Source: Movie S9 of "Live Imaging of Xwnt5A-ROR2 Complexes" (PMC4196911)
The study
The authors made a fluorescent version of the frog non-canonical Wnt ligand Wnt5A (Xwnt5A-EGFP) and use live imaging and fluorescence correlation spectroscopy to study it and its co-receptor ROR2 in Xenopus embryo tissue.

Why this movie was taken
It is the longer recording of the co-receptor without added Xwnt5A-EGFP. mRNA for ROR2-mCherry (red; 40 pg in the matching figure) was injected into the two dorsal blastomeres of eight-cell embryos. Dorsal marginal zones were explanted at stage 10.25 and filmed at stage 10.5 (onset of gastrulation) by spinning disc microscopy at room temperature. The caption does not name the green signal; it may be the membrane marker Gap43-GFP listed in the methods, but this is unsure. Yellow is red and green overlap. Single merged panel. Optical sections 0.5 µm apart were taken every 20 s for 10 min; the printed clock runs from about -1 s to 9 min 57 s over 28 frames. Scale bar length not stated.

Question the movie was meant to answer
Where is ROR2-mCherry in these cells, how is it distributed, and does this change over ten minutes?

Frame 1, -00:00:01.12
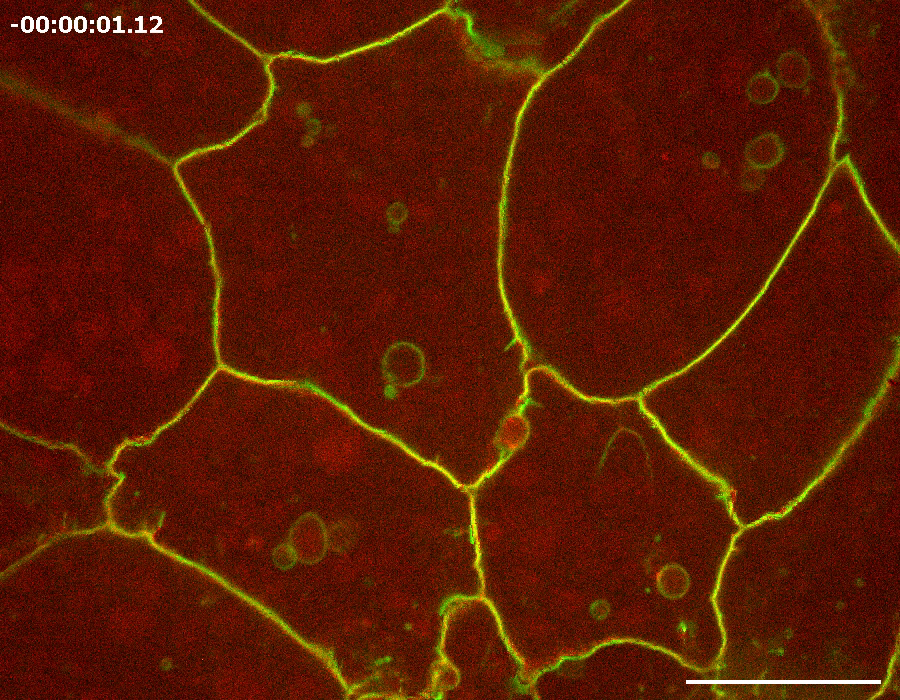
These are dorsal marginal zone cells at the onset of gastrulation, tissue that in the embryo will soon intercalate and elongate by convergent extension. ROR2 is a single-pass receptor tyrosine kinase that binds Wnt5A through its extracellular cysteine-rich domain, and non-canonical signalling of this kind helps control polarity, protrusion and adhesion. With no Wnt5A added, the movie tests where the receptor sits on its own and whether it stays spread out or gathers into patches over ten minutes; endogenous ligand may still be present.

At the start, ROR2-mCherry lines nearly every cell–cell contact as a thin, mostly continuous band, overlapping the second label, which is probably a membrane marker. The receptor has therefore reached the plasma membrane, with no regular series of large clusters along the contacts; only a few short stretches, such as one near a cell vertex, look relatively receptor-rich. Short spikes and folds at some contacts carry relatively more of the second label, suggesting small protrusions. Round vesicles inside several cells carry the second label strongly on their rims but ROR2 more unevenly: on the largest, in the large central cell, the receptor is faint, less than half its share on the contacts. Some are probably macropinosomes or large endosomes, though a still frame cannot show their origin. A rounded body lodged in one contact has a receptor-rich interior with little second label, perhaps a bleb or a protrusion cut in cross-section. The diffuse cytoplasmic signal may include yolk autofluorescence.

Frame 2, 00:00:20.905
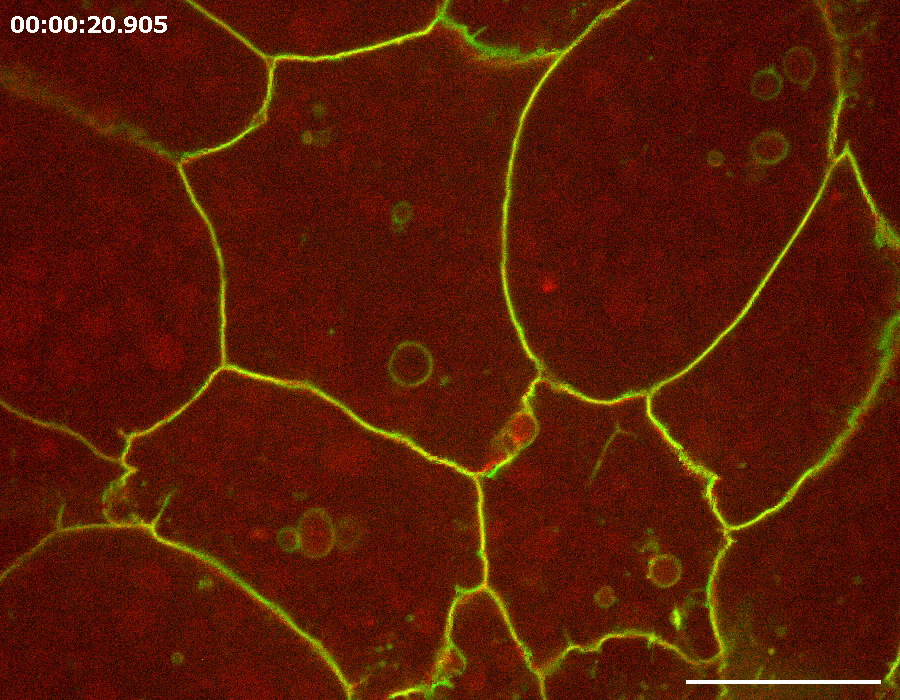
The cells keep remodelling their contacts within about 20 s, while ROR2 coverage stays even. ROR2-mCherry still follows nearly every contact as a continuous band overlapping the second label, and no new row of clusters has formed. Short spikes near the central vertex have disappeared, while those on the lower-left contact persist and the membrane beside them has opened into a small loop. Such fast turnover suggests actin-driven protrusions and folds, though small shifts in the optical plane could contribute.

The rounded body in the short central contact now has a second, fainter compartment beside it, and a receptor-rich strip lies between it and the vertex. This fits a changing protrusion or membrane pocket better than a fixed cluster. The faint arch inside the neighbouring cell has become a thin branched line, probably a membrane fold or an indenting protrusion crossing the section. Larger vesicles keep roughly their size and place, so they are not transient ruffles.

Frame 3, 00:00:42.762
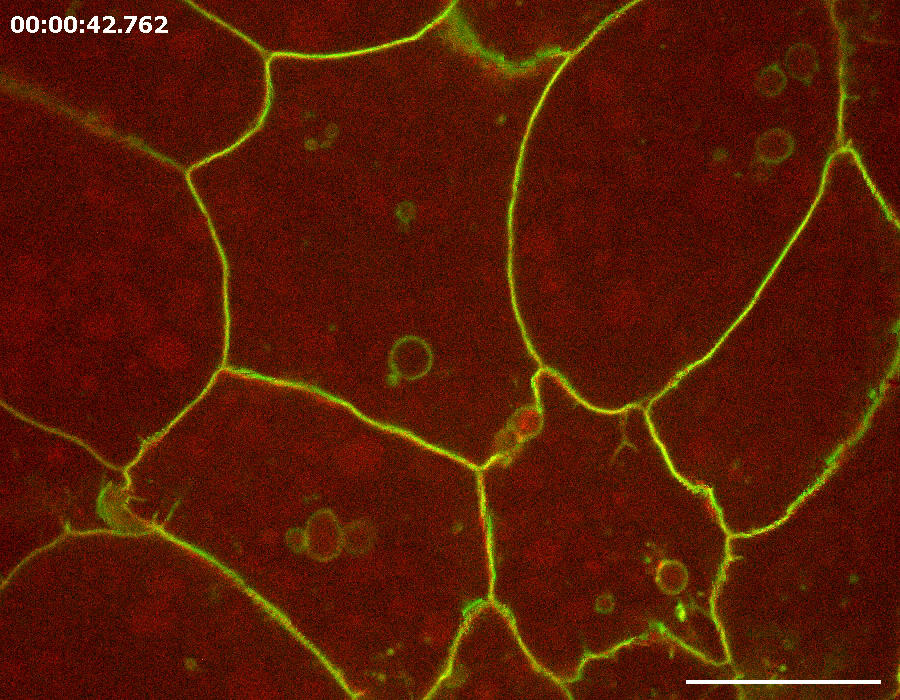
The cells keep reshaping their contacts while ROR2-mCherry stays spread along them, with no stable row of clusters after about 40 s. The branched line inside the lower central cell now joins the contact above it through a thin stalk. This makes it probably a branched, filopodium-like protrusion from a neighbour pressing into this cell, or a fold of the shared membrane, and it carries both labels. A new short spike projects from the contact below the lower-right vertex, while the jagged contact above that vertex has partly straightened. At the lower left, the small loop has become a broad patch of labelled membrane, as if a sheet-like protrusion now lies in the section.

The rounded body persists with its receptor-rich interior, but the strip I called receptor-rich beside the vertex is no longer distinct. That strip was not a stable cluster; like the paired fringes along other contacts, it may reflect membrane moving between exposures of the two channels.

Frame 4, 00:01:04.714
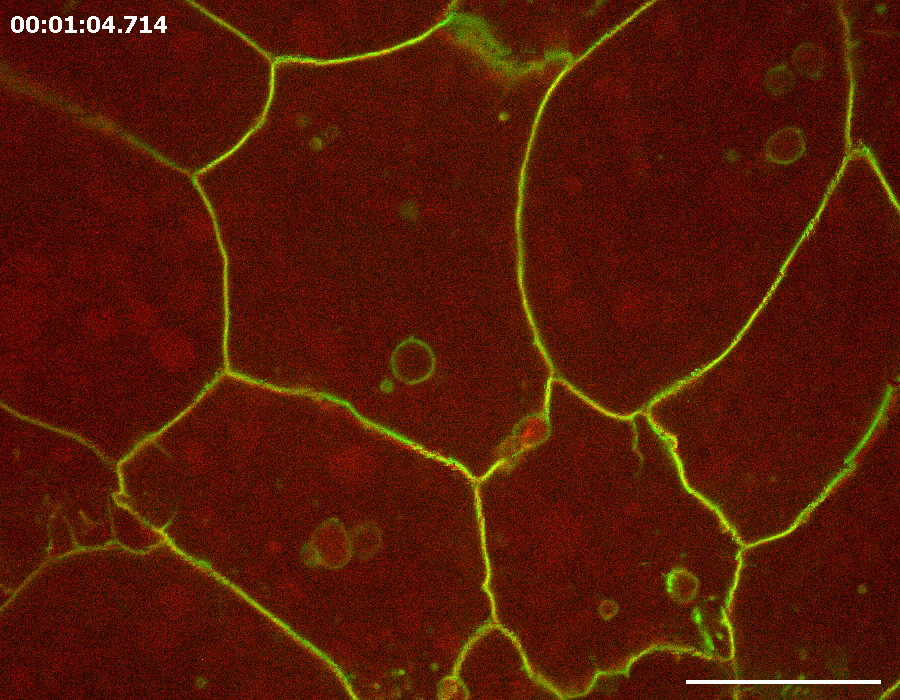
The cells keep turning over thin protrusions within about 20 s, while ROR2-mCherry stays spread along the contacts without forming a row of clusters. At the lower left, the broad membrane patch has given way to several slender, partly branched processes rising from the contact. This probably reflects a sheet-like protrusion breaking up or withdrawing into filopodia or retraction fibres, although the section may now cut the same structure at another level. In the lower central cell, the forked process has become a single wavy thread still rooted in the contact, which supports a flexible protrusion over a fixed membrane fold. The thread carries ROR2, but with only about 60% as much receptor per second label as the contact it grows from, so the receptor enters protrusive membrane without concentrating there.

The short spike below the lower-right vertex has gone, and a new kink has formed higher on the neighbouring contact. The rounded body keeps its receptor-rich interior, making it far longer-lived than these protrusions. Near the foot of the lower central cell, material rich in the second label has spread into streaks, perhaps membrane folds or moving vesicles.

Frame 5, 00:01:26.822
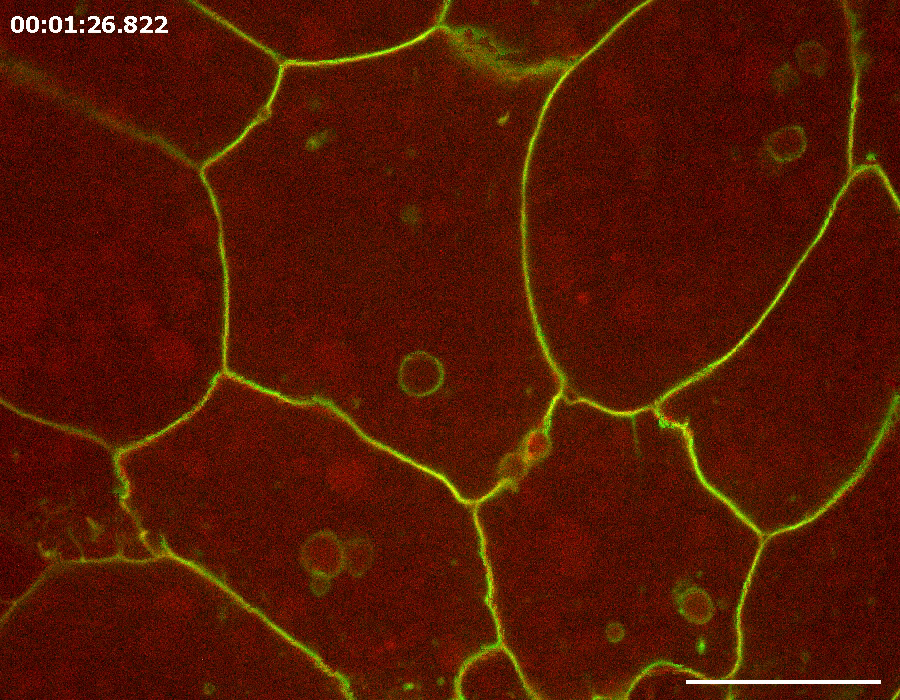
The cells are shifting relative to one another as well as remodelling their membranes, yet ROR2-mCherry still covers the contacts evenly. The vertices have not all moved the same way: the lower end of the short central contact moved down, the vertices on the right of the lower central cell moved sideways, and those of the far-left cell barely moved. At the lower left, the two ends of the short contact moved apart, lengthening it by about a third in 20 s. This is local deformation, probably from uneven tension or explant relaxation. No neighbours have exchanged, so it is not evidence of intercalation.

The wavy thread in the lower central cell is now shorter, straighter and fainter, as expected if an actin-based protrusion is withdrawing, though its tip may have left the section. At the lower left, the slender processes have become short stubs and separate bright fragments. Below the right-hand vertex, the contact has buckled into a step while the rest smoothed out.

The rounded body now shows two distinct, adjoining compartments, with only the upper one receptor-rich inside. This difference points to separate membrane-bound pockets or blebs rather than a ROR2 cluster on the contact.

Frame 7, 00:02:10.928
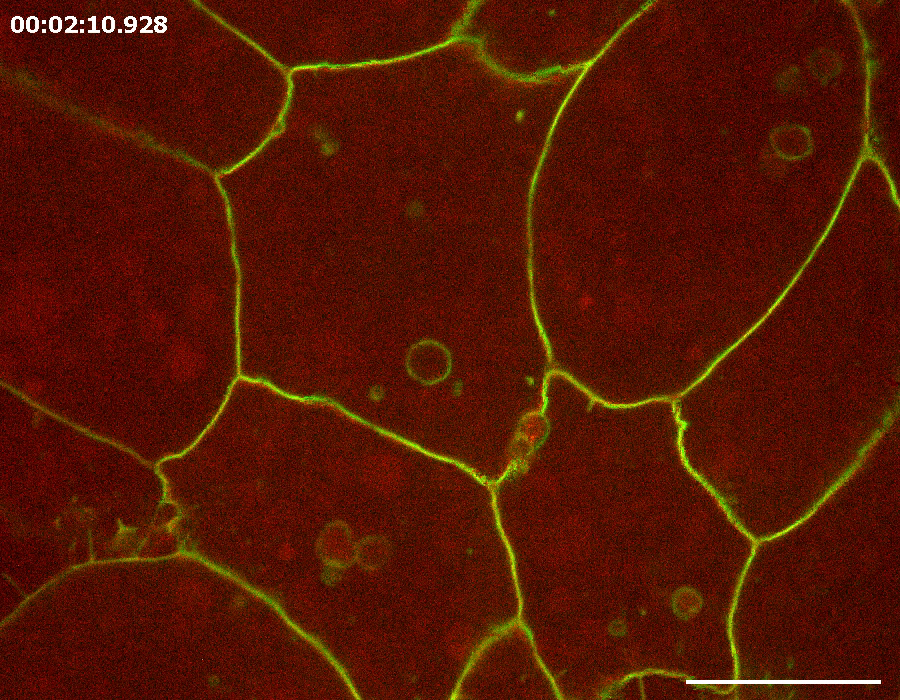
The cells keep redistributing length between neighbouring contacts, while ROR2-mCherry stays continuous along them. The short central contact holding the rounded body has shortened by roughly a tenth, almost all in the last 20 s, and the contact joining its upper vertex to the right-hand vertex has lengthened by about a third, most of it in the same step. This coupling suggests uneven actomyosin tension moving their shared vertex, although the explant may also be shifting through the section. The lower-left contact, which had lengthened, went slack and then gave back most of its last gain, but it is still longer than at the start, so the change is only partly reversed. Neighbours have still not exchanged.

In the lower central cell, the wavy thread has disappeared, which fits withdrawal; a separate short spur now projects from the same contact. At the lower left, pointed, sheet-like membrane has reappeared, so this edge remains protrusive. The ruffled upper contact has narrowed to a cleaner line, by smoothing or by standing more upright.

The rounded body's lower compartment is now tucked against a larger upper one, as deformable membrane pockets would be. Receptor-rich flecks along the contacts come and go without becoming stable clusters.

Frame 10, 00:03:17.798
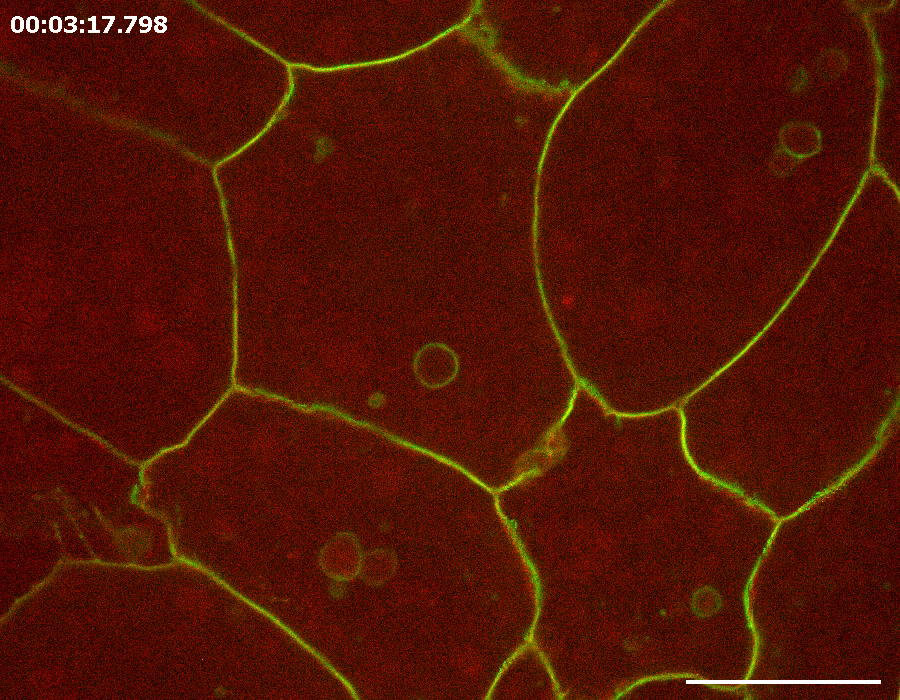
The cells reverse some of their earlier contact changes, while ROR2-mCherry still forms a continuous coat along the contacts without gathering into stable clusters. The short central contact has regained several percent of its length. The contact from its upper vertex to the right-hand vertex has lost nearly a fifth, mostly within the first 20 s before levelling off. The trend I linked to uneven tension is therefore, so far, a fluctuation rather than progressive remodelling, and neighbours have not exchanged.

The rounded body has lost its distinct receptor-rich interior, and its compartments now lie stretched along the contact. This fits pockets or blebs flattening or emptying, although the section may have shifted. Its receptor-rich core thus lasted only minutes.

The spur below the right-hand vertex persisted before being absorbed into a smooth, bowed contact. At the lower left, the pointed sheet has given way to slender threads, consistent with retraction fibres or filopodia, and the neighbouring short contact straightened, then buckled again. The upper contact has broadened again, so its narrowing was temporary.

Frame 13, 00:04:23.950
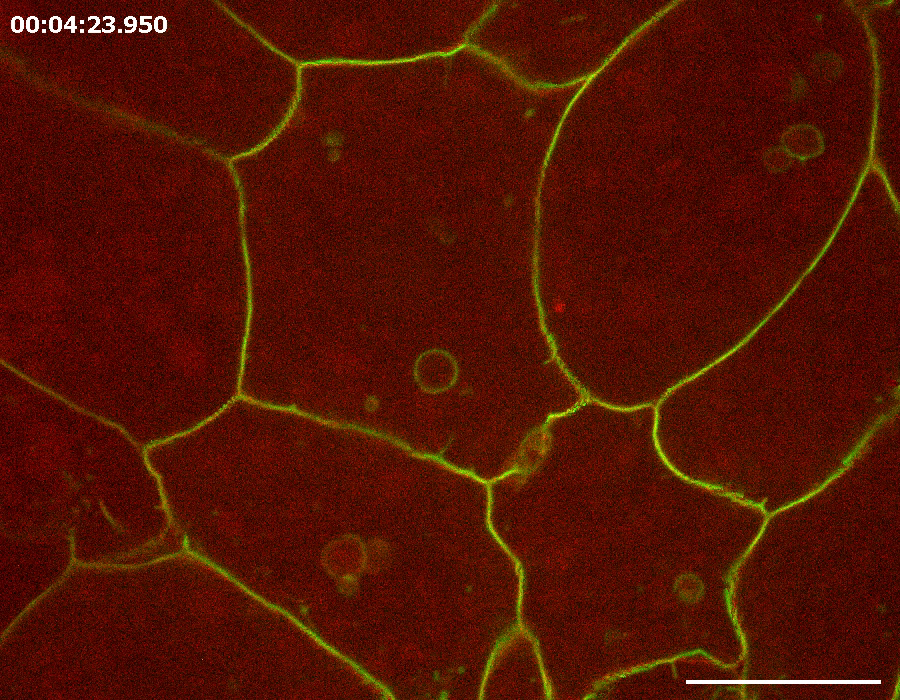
The cells shorten one junction well beyond its earlier fluctuation, while ROR2-mCherry still coats the contacts without forming stable clusters. The contact from the central vertex to the right-hand vertex lost more than a third of its length, all within about 45 s, then levelled off as the two vertices drew together. It is now shorter than at the start, so my view of a mere fluctuation is less secure. Uneven actomyosin tension probably contributes, but neighbours have not exchanged. The adjoining central contact has bent sharply above the rounded body, whose compartments remain deformable pockets without a concentrated ROR2 core.

New spikes have emerged over the last 20–40 s beside the central and lower-right vertices, and from the contact between the large central cell and the cell below it on the left, probably actin-driven. At the lower left, a membrane pocket opened, then flattened as most threads disappeared, which fits retraction; the short contact there lengthened by about a quarter, then gave most of it back.

One ROR2-only spot inside the large upper-right cell persists throughout, perhaps a trafficking vesicle, although autofluorescence is possible.

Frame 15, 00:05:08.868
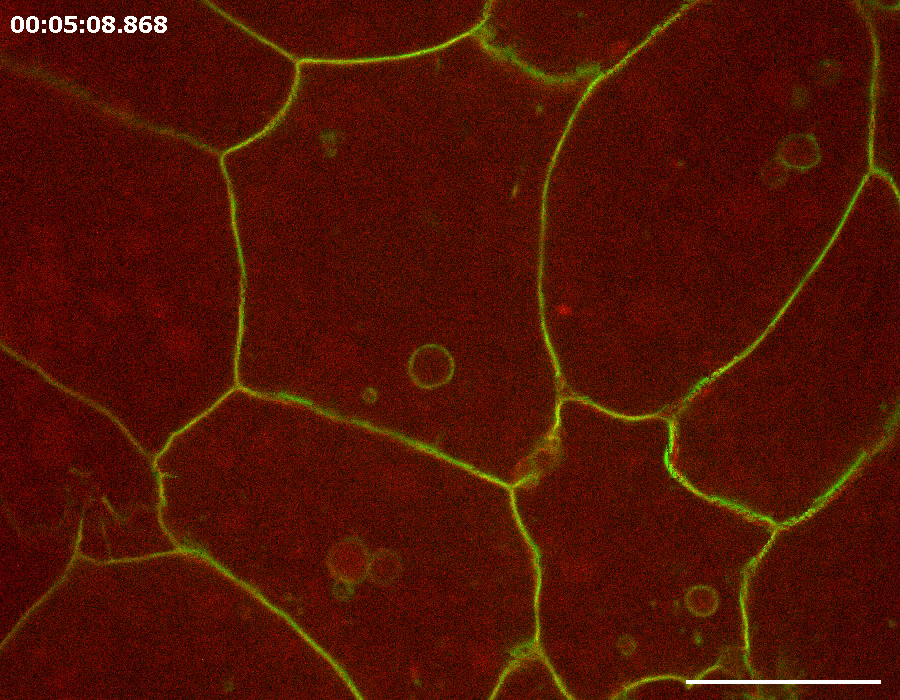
The cells regain the junction they had just shortened, while ROR2-mCherry still coats all contacts evenly. The contact between the central and right-hand vertices lengthened by roughly 60%, nearly all of it within 20 s, returning to about its starting length. Its earlier collapse was therefore another reversible fluctuation, not junction loss. The central vertex slid up most of the way toward a spike on the adjoining contact, so the lower central cell gained contact with the large upper-right cell as the large central cell lost some. This suggests rapid adhesion or tension change at the vertex, though a shift in section could contribute. The central contact shortened by about a fifth and lost its sharp bend.

Small openings lined with membrane now appear at both vertices, probably slack membrane or loosened corners. Fringes below the right-hand vertex, with ROR2 displaced to one side, most likely reflect movement between channel exposures rather than clustering. At the lower left, fine threads have re-formed, so that edge remains protrusive.

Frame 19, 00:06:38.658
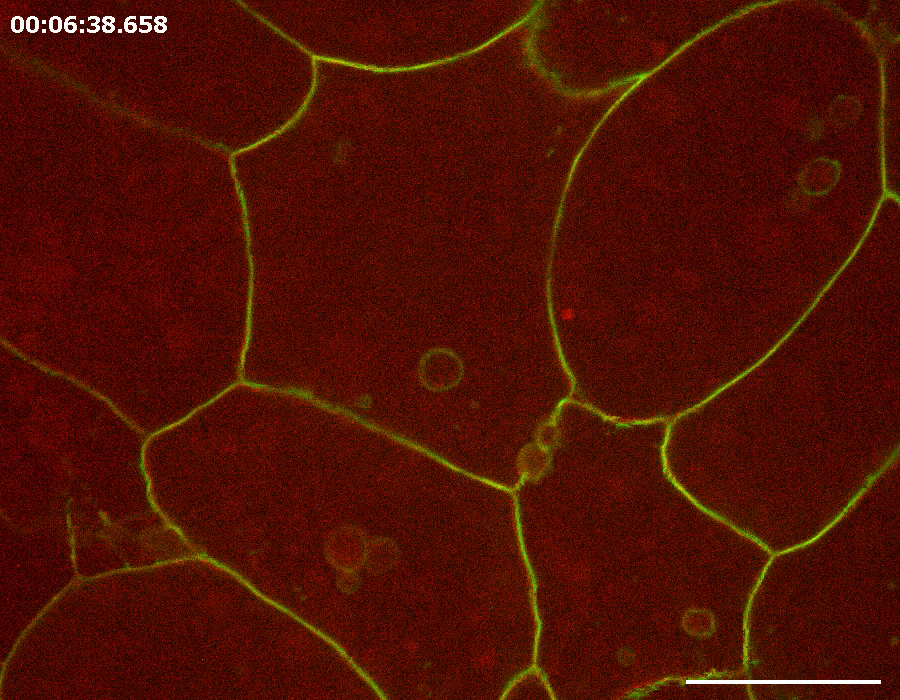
The cells smooth and bow their contacts over these 90 s, while ROR2-mCherry remains a continuous coat without stable clusters. The fringes and displaced receptor below the right-hand vertex are gone from a now clean, curved contact, which supports channel-timing mismatch on a moving membrane rather than clustering. The openings at both vertices closed within about a minute, so the corners were only briefly slack or loosened. The junction between those vertices sagged, sent out a small spike and flattened again, with length changes within its usual fluctuation.

The short lower-left contact lengthened steadily by about 40%, and the contact meeting its lower end lengthened mainly in the last 20 s. Their shared vertex moved toward the cell that lies left of the lower central cell, a local deformation probably driven by uneven tension, without neighbour exchange. Membrane sheets and threads continue to turn over there.

The rounded body has rounded up into two compartments whose relative sizes switched. Both pockets survived with their outlines intact, so they deform rather than empty, though changing section depth may exaggerate their size changes.

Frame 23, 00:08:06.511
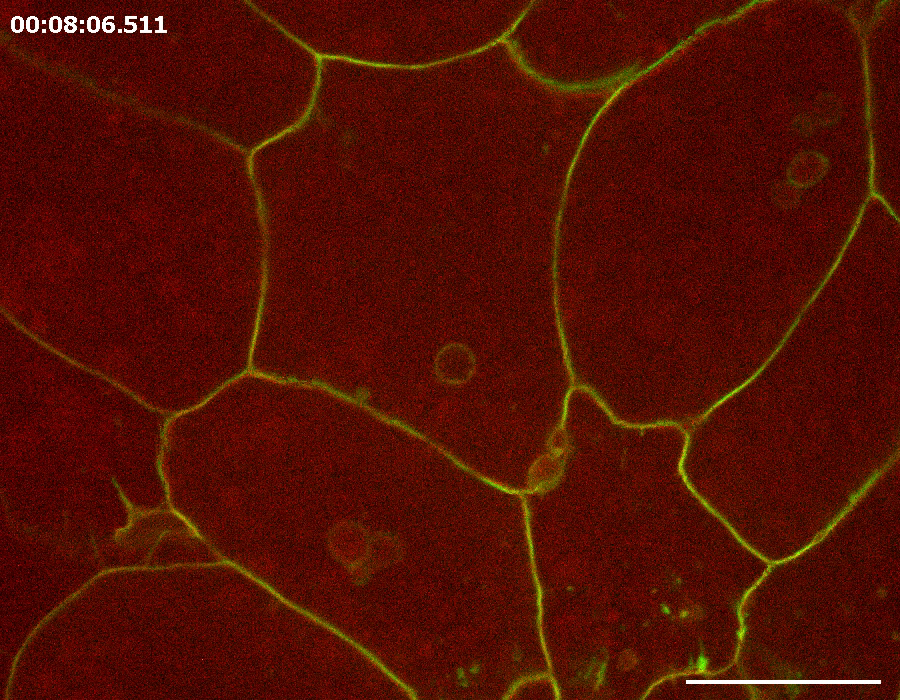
The lower central cell again shows small bodies rich in the second label, like those beside its large vesicle in the first minute and a half, while ROR2-mCherry keeps its continuous coat on the contacts without stable clusters. A streak appeared beside the vesicle within about 20 s, and more spots and streaks built up in the cytoplasm and along the lower contacts. The vesicle lost its clear rim over the same period, and the adjoining contact buckled. These bodies carry relatively little ROR2, so the two labels may be sorted differently during trafficking. Membrane folds or protrusions entering the section could explain them as well, since the vesicle's fading suggests a change of level. In the large central cell, the big vesicle's rim is losing the second label, but its fainter ROR2 is not.

At the lower left, the short contact ruffled and lengthened by about a fifth, and a membrane-lined pocket with a spike formed within about 45 s, then partly flattened, probably through protrusion turnover. The central-to-right junction again lengthened within its known range as its right-hand corner opened slightly. Neighbours have not exchanged.

The ROR2-only spot in the large upper-right cell has faded from view; it may have moved out of the plane.

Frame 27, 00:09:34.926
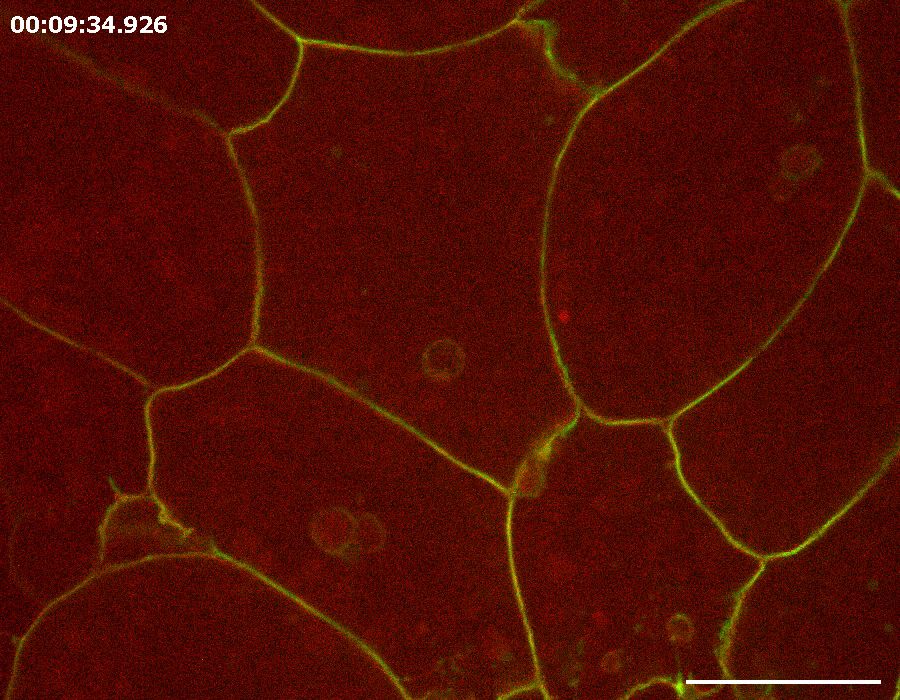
The cells keep deforming reversibly, and ROR2-mCherry still coats their contacts continuously without stable clusters, even near the end of this ligand-free recording. The junction between the central and right-hand vertices shortened steadily by about a quarter, a change still within its known range, without neighbour exchange; at the central vertex a tiny gap opened and closed again within about 20 s. The sagging upper contact became shorter, steeper and jagged, probably through uneven tension and membrane slack.

In the lower central cell, the bodies rich in the second label thinned out each time the large vesicle's rim came back, the last time within about 20 s. This weakens my reading of a build-up by trafficking; folds or protrusions passing through the section now seem likelier. In the large central cell, the other big vesicle behaves differently: its second label keeps fading while ROR2 stays on its rim. Loss of focus should dim both, so the second label may be leaving this membrane.

The rounded body's compartments flattened and blurred, then one clear pocket re-formed. At the lower left, protrusive membrane now encloses a larger pocket, perhaps a gap between cells or a sheet cut in section. A ROR2-only spot is again visible in the large upper-right cell, so the earlier one may have merely left the plane, though identity is uncertain.

